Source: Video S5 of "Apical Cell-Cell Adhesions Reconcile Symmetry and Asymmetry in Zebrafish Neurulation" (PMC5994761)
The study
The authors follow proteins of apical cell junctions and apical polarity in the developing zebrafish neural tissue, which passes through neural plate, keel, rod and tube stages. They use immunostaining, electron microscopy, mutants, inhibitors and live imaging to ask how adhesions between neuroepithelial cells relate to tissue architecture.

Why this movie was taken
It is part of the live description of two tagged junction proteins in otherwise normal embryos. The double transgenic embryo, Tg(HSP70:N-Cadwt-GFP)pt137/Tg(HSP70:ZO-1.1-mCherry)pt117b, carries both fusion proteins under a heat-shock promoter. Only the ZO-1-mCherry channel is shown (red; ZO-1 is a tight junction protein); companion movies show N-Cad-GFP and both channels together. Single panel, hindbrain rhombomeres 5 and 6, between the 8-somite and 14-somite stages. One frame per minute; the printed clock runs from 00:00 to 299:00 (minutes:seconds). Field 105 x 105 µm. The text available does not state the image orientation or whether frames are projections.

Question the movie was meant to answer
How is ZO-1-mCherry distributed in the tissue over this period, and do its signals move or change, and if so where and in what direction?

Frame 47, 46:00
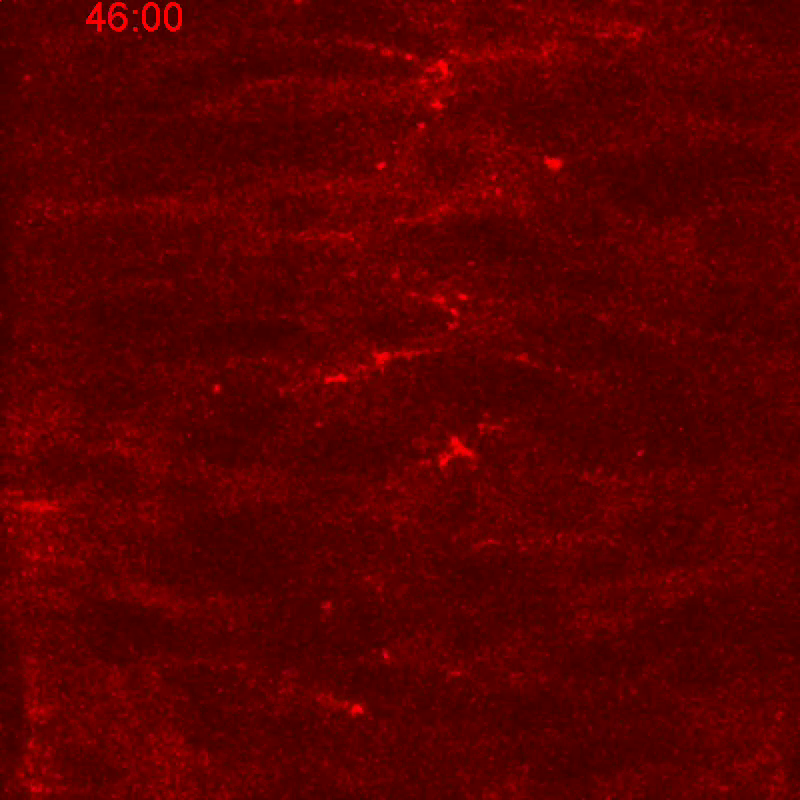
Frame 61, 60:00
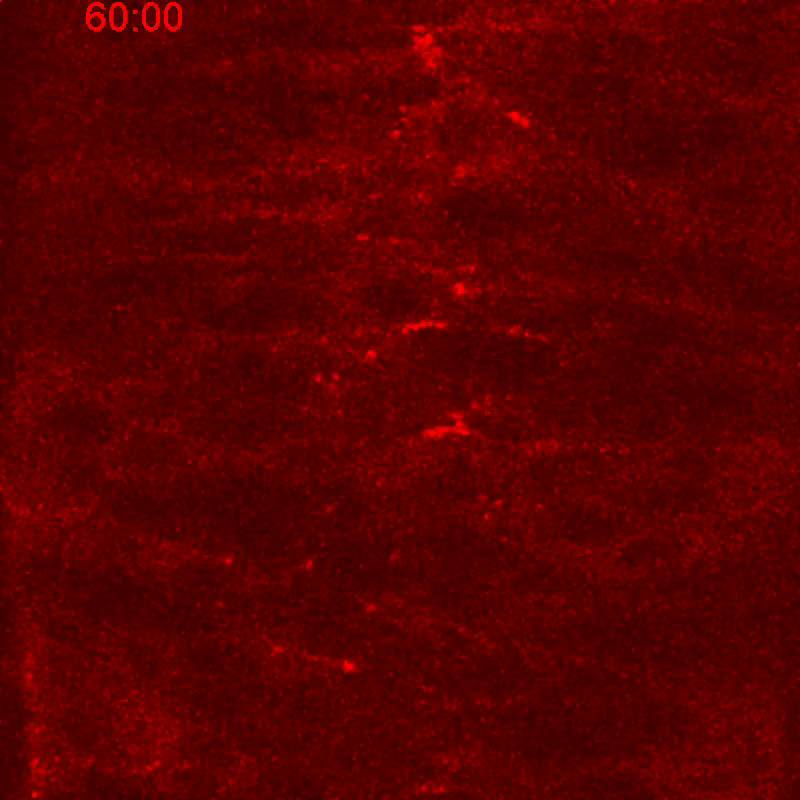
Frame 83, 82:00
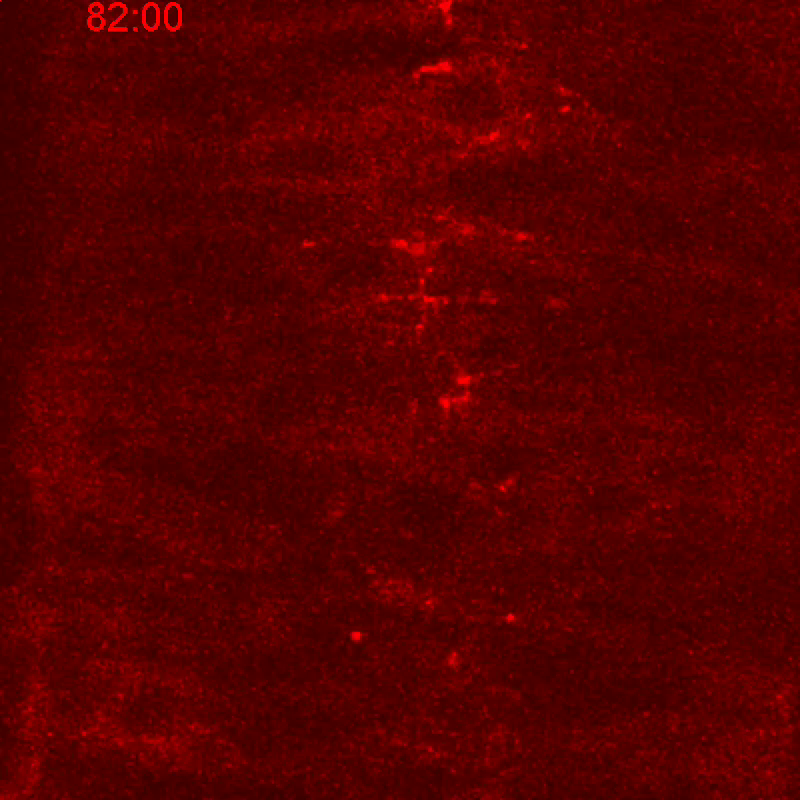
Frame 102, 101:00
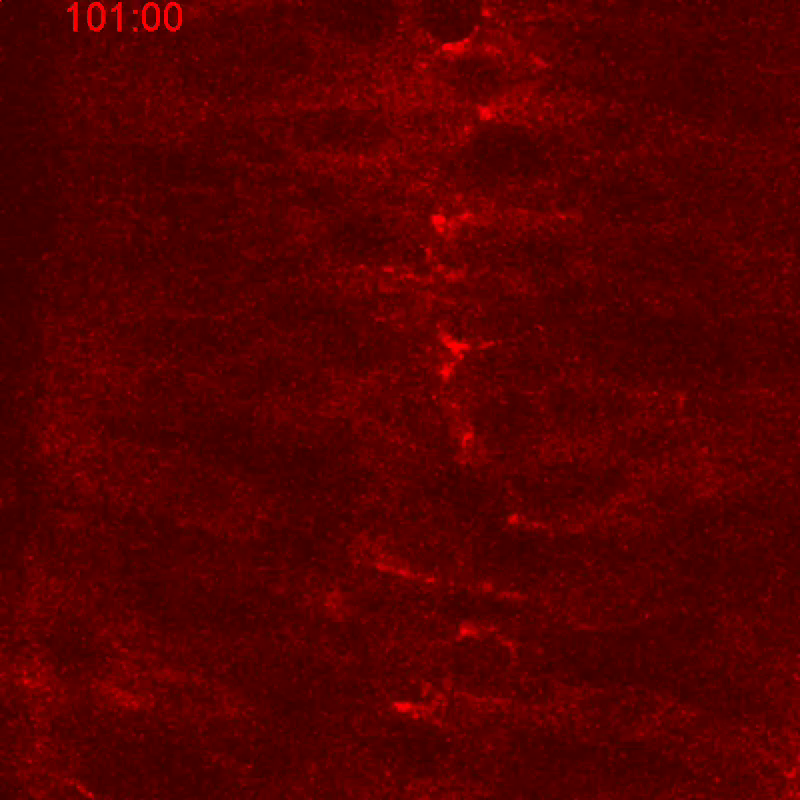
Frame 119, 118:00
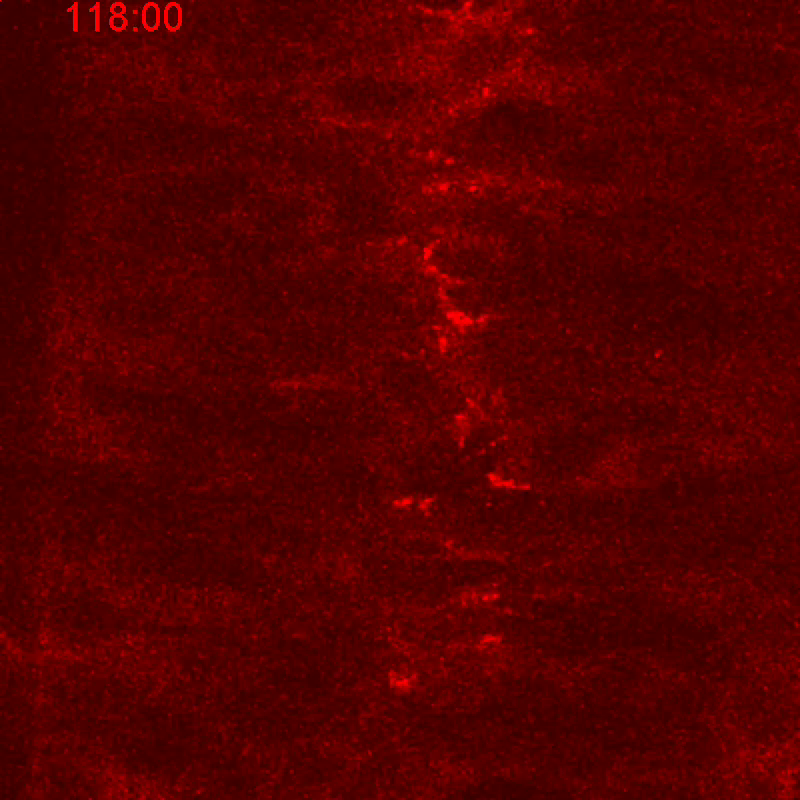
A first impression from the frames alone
ZO-1 patches move toward the midline from opposite flanks along cell sides before a continuous apical line exists. Seen: ZO-1 streaks and foci on lateral contacts shorten or shift about 3-5 µm toward the band from both sides (46:00-60:00, 118:00-132:00, 145:00-160:00), and scattered signal becomes a file. Shared tissue drift runs along the band, so it cannot produce opposed shifts. Inference: the apical junction belt is partly built from junctional patches gathered from the sides of cells, not only assembled in place. Actomyosin flow or contact shrinkage is a plausible driver but is not visible. Some streaks also fade at the outer end or move outward, so selective disassembly contributes.

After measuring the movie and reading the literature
Junction protein clusters gather at the midline
In the forming fish hindbrain, clusters of the junction protein ZO-1 gather at the midline before a continuous line forms there, with a small and statistically fragile net inward drift (37 of 55 tracked clusters); the source paper already says this, and two of the three examples picked out in this movie sit at sites of cell division.

The decisive tests, marking a lateral pool of ZO-1 and following it to the midline, 3D tracking and a second embryo, cannot be done with these files. What follows concerns one embryo.

As the zebrafish neural keel becomes a rod, left and right cells meet at a midline where apical junctions assemble. The first reader saw ZO-1 patches on lateral contacts move inward from both flanks before a continuous line existed.

Gathering at the midline is clear: the median distance of ZO-1 peaks falls from 10.1 to 2.4 µm. Movement of individual foci is less certain. After subtracting tissue motion measured on the N-Cad-GFP channel of the same recording, 37 of 55 off-midline tracks in frames 47-161 go inward, with a median of 0.59 µm in about 8.5 minutes. Tracks chosen by end or mean position agree, and false midlines show no inward pull. But neither side alone passes a sign test, block resampling gives an interval that includes zero, far foci show no bias (3 of 7), and no corrected track reaches 3 µm, so the stated 3-5 µm is not supported. The tissue-motion estimate recovers sideways shifts imperfectly. N-Cad peaks show no bias. About 40% of one-minute steps are outward.

Of the three named examples, the oblique contact compacts inward but also loses its outer end. The facing foci approach by 3.0 and 2.0 µm and two left spots fuse, but two cells had rounded at that site 15-25 minutes earlier. The upper streak is a cell division, after which ZO-1 lines the new daughter interface. The red-only movie hides these divisions. Among 6 rounded cells inspected, 2 show such a line clearly and 4 are unclear.

I therefore read this as a mixture: halting apical movement of lateral foci, loss of outer signal, and rearrangement around divisions. Whether foci slide along membranes or ride with shortening contacts is untested, as is the driver.

The phenomenon is not new. The paper says of these videos that foci generally move basal to apical, sometimes reverse, and fuse at the apical adhesions; the legend of this video repeats it. Figure S4B-C draws it and Figure 4E supports relocation without new synthesis. The nearest other work I opened reports Cdh2-GFP concentrating in cleavage furrows and Pard3-GFP puncta coalescing and marking furrows. What is left is a set of counts with controls, and a note that live ZO-1 can mark a new daughter interface before the continuous line exists.

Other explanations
1. Contact shortening or cell-shape change carries foci with the membrane: about 50% as a contributor. Not excluded; 96-px patches cannot resolve single contacts and lateral recovery is imperfect.

2. Midline divisions reposition or deposit ZO-1: about 50% as a contributor. Of 6 rounded cells inspected (not a systematic census), 2 show a clear ZO-1 line on the new daughter interface (frames 101-105; frames 155-161); the other 4 are unclear. Against it as the sole cause: the bias remains without the upper division site (34 of 50), although other division sites were not removed.

3. Selective loss of outer signal plus growth at the midline, without transport: about 40% as a contributor, 20% as the main cause. The oblique contact loses its outer end.

4. Chance or dependent tracks: about 15% for the tracked bias, not for the concentration of signal.

5. Rigid drift: cannot give opposed shifts. Movement through the focal plane: not excluded.

6. Regression to the mean: unlikely as the sole cause.

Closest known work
Nearest: PMC5994761 (source, opened in passages): same finding in the same movie. Left as new: counts, displacement sizes and controls only.

PMC7774892 (opened in passages): zebrafish neural rod; Pard3 and ZO-1 puncta become apical rings; Cdh2-GFP becomes strongly concentrated in the cleavage furrow of midline-crossing divisions. Same kind of event as at the division sites here; differs in the protein (live ZO-1 here).

PMC3623869 (opened in passages): Pard3-GFP puncta coalesce toward the centre and Pard3-GFP is often at the furrow of midline-crossing divisions; ZO-1 in fixed tissue.

PMC11550478 (abstract only): outward flow of junctional complexes during zebrafish lumen formation; a different step.

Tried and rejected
Rigid drift (rejected). Regression to the mean as sole cause (unlikely). Upper streak as a clean patch-transport case (rejected). My earlier statement that no rounded cell lay beside the facing foci holds only for frames 119-133; looking earlier showed two rounded cells at that site at frames 92-103, so that example is no longer clean. Later window, frames 200-300: no overall bias (54-57% inward, p at least 0.1), though the left side alone does at threshold 7 (71%, n=17, p=0.027). N-Cad as a parallel case: no bias, though its peaks lie on diffuse membranes and used a lower threshold.

